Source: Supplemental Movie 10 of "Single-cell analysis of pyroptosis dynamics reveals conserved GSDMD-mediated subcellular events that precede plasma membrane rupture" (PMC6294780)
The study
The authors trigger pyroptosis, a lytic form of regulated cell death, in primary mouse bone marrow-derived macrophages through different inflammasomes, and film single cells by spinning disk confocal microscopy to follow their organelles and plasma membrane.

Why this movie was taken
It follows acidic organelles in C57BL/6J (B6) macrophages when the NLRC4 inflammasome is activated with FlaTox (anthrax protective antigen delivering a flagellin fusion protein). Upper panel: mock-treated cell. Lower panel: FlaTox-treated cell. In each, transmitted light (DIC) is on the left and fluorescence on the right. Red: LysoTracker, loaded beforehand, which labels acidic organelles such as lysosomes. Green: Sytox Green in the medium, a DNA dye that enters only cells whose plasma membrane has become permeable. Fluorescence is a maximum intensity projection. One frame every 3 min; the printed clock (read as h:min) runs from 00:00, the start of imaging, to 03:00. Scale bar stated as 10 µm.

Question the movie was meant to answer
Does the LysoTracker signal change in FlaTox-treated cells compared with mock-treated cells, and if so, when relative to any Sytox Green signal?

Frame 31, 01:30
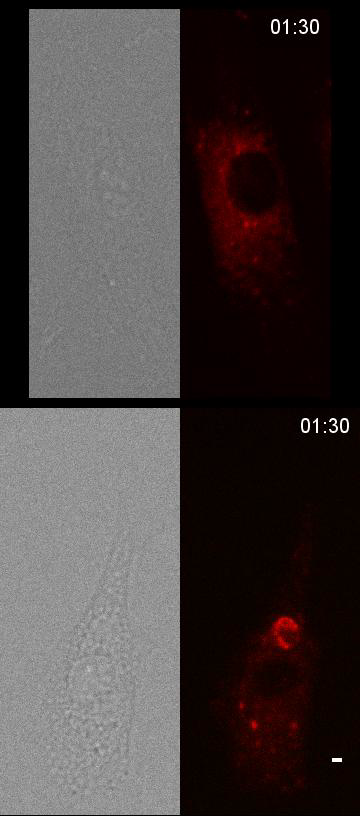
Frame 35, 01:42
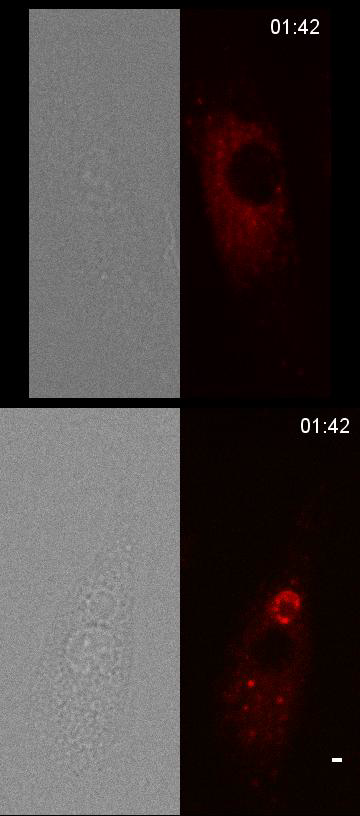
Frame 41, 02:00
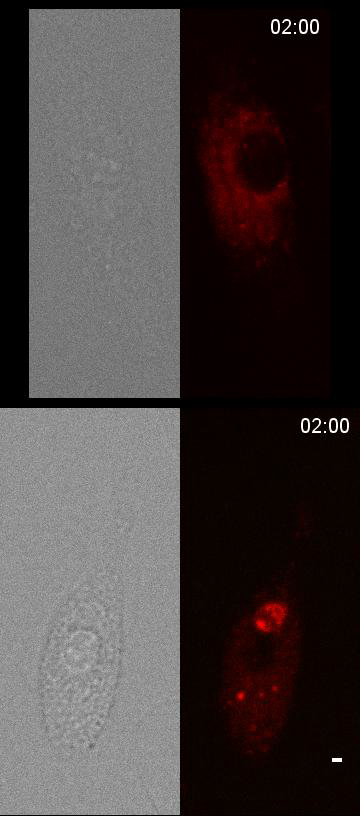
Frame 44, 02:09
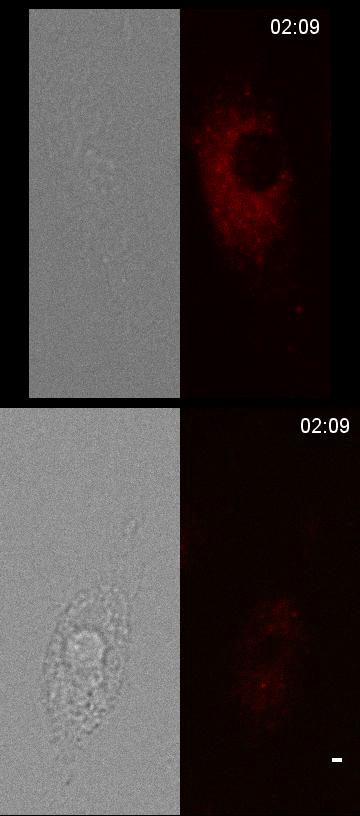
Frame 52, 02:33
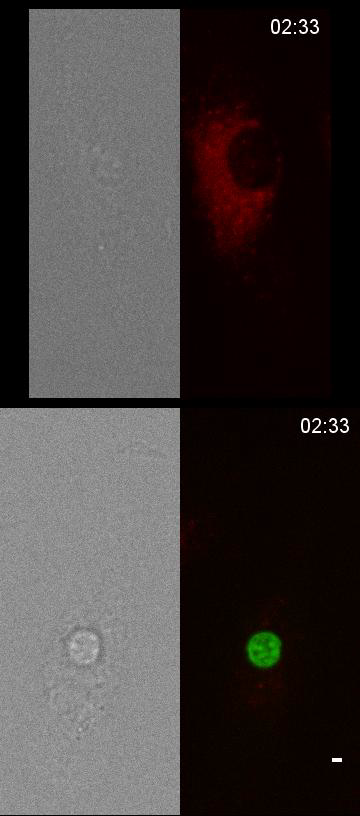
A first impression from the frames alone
Ring and cytoplasmic haze collapse in the same interval, with no burst of released dye. Frames: between 02:06 and 02:09 all the bright ring bodies and the diffuse cytoplasmic signal fall together, and no brighter cytosol or nucleus appears. Inference: separate organelles failing in one interval suggests a cell-wide trigger, such as ion or pH equilibration or ATP loss, more than independent ruptures. The haze may be small acidic vesicles or dye held by other gradients. A brief dye burst could have been missed between frames, because neutral LysoTracker crosses membranes.

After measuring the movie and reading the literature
Acidic-organelle dye mostly lost within three minutes
In one filmed macrophage, shortly before it became leaky to a DNA dye, the large ring of acidic bodies and the fainter haze elsewhere lost most of their signal within the same three minutes, but this spacing is too coarse to show whether the organelles failed together or one after another, or why.

The tests that would tell deacidification from rupture (preloaded dextran, a rupture reporter, cytosolic pH and ATP, imaging at seconds) are not in these movies, so the cause of the collapse is untested.

What is seen, in one of one FlaTox cell: the dying macrophage holds much of its acidic dye in one ring of bodies, with haze and puncta elsewhere, steady for two hours. Between 02:06 and 02:09 the ring loses 78% and the haze 58%, and the whole cell two thirds. The mock cell is unchanged. Sytox Green is first clear at frame 46, six minutes later. Faint bodies remain, and a little haze may have gone a frame earlier.

No nuclear or outside rise is seen, but the test is weak: the ring's extra dye spread over the cell would add only about 8 grey levels.

The step from simultaneity to a cell-wide trigger is not secured. Movie 9, one LeTx cell at one-minute steps, takes about three minutes to fall. Most linked bodies keep pace with the haze (11 of 14 at frame 87), which suits a common cause, although haze overlies them. Against it, the brightest body drops while the haze is still at 98%, and contrast loss differs between bodies. My tracking makes equally large errors in a healthy stretch, and the bright body lies on a retracting edge, so neither order nor synchrony is established.

The best guess, about 50%, is loss of ion and proton gradients after early membrane permeability. In FlaTox cells calcium entry and LysoTracker loss have the same 6-9 min lead. In LeTx cells the leads differ, and TMRM falls on average 20 min before rupture, both of which count against a single trigger. TMRM falls in one interval in one of two movies. Lysosomal permeabilisation (about 30%) is supported by cathepsin B release.

The source paper already reports the loss and its lead as lysosome leakage. Its Supplementary Fig. 5b shows abrupt loss to zero by Sytox positivity in about five or six of 19 FlaTox cells by eye, others partial, so this cell should not stand for the group. PMC2775945 saw LysoTracker Red retained in LeTx-killed RAW cells, so the dye is an uncertain sign of rupture. What is new is small: in one cell, ring and haze drop in the same frame interval with no visible burst.

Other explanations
1) Lysosomal membrane permeabilisation, by gasdermin or downstream injury, of many bodies within minutes (about 30%). For: cathepsin B appears in the supernatant, faintly after FlaTox and strongly after LeTx (Fig. 9); the paper says 'lysosome leakage'; LeTx causes loss of acidity with cytosolic cathepsin (PMC2775945); uneven loss in Movie 9. Against: haze falls with the ring; no nuclear rise, a weak test; FlaTox lysates keep most cathepsin B, a population blot that may follow lysis. A pore-former acting on every lysosome would also look synchronous. 2) Both, gradient loss then breakage (about 15%): ghosts stay in place while the dye goes. 3) Focus, bleaching or scaling artefact (under 3%): mock steady, DIC visible, Sytox follows. 4) Exocytosis or detachment of organelles (about 2%): residual bodies stay near their old positions.

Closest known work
Nearest: PMC6294780 (source, opened): same cell type, dye, loss and lead, whole-cell curves of 19 FlaTox cells. Left as new: only that in 1 cell ring and haze drop in the same interval without a visible burst. PMC2775945 (opened in passages): LeTx in RAW cells, acidity lost by acridine orange, yet LysoTracker Red stays on lysosomes to and after death, read as permeabilised but intact; same question, opposite behaviour of this dye, other cell line. PMC5682879 (opened in passages): TMRM loss within a minute of Sytox Blue influx, GSDMD-dependent; similar cell-wide loss of function, no lysosome dye. PMC10611922 (opened): organelles and LAMP-1 retained in pyroptotic corpses; agrees with ghosts in place, no acidity measured. PMC12527936 (not opened, abstract only): gasdermin pores permeabilise lysosomes; supports the rival.

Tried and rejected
Artefacts (scaling, bleaching, focus, saturation): rejected. Burst into the nucleus: none at frame 44 in a fixed mask; the rise there in frames 41-42 is nuclear motion; the tracked minimum rises 6.2 -> 8.9 over frames 41-43 as the cell rounds up, and similarly before the loss in Movie 9, so a small early dye release is not excluded. In Movie 9 it then falls 10.0 -> 6.1 -> 3.1. Per-body timing in Movie 9: one-to-one linking replaced the nearest-maximum tracking of a check, which let two tracks merge; its healthy control shows link errors as large as the effect, so no order of failure is claimed beyond the brightest pixel. My earlier statement that TMRM loss is comparable in 2 of 2 movies is withdrawn: 1 of 2. Discarded: post-collapse haze and nuclear values from shrinking masks, Movie 9 maxima and green in a check (scale bar included), residual correlations (too mixed).

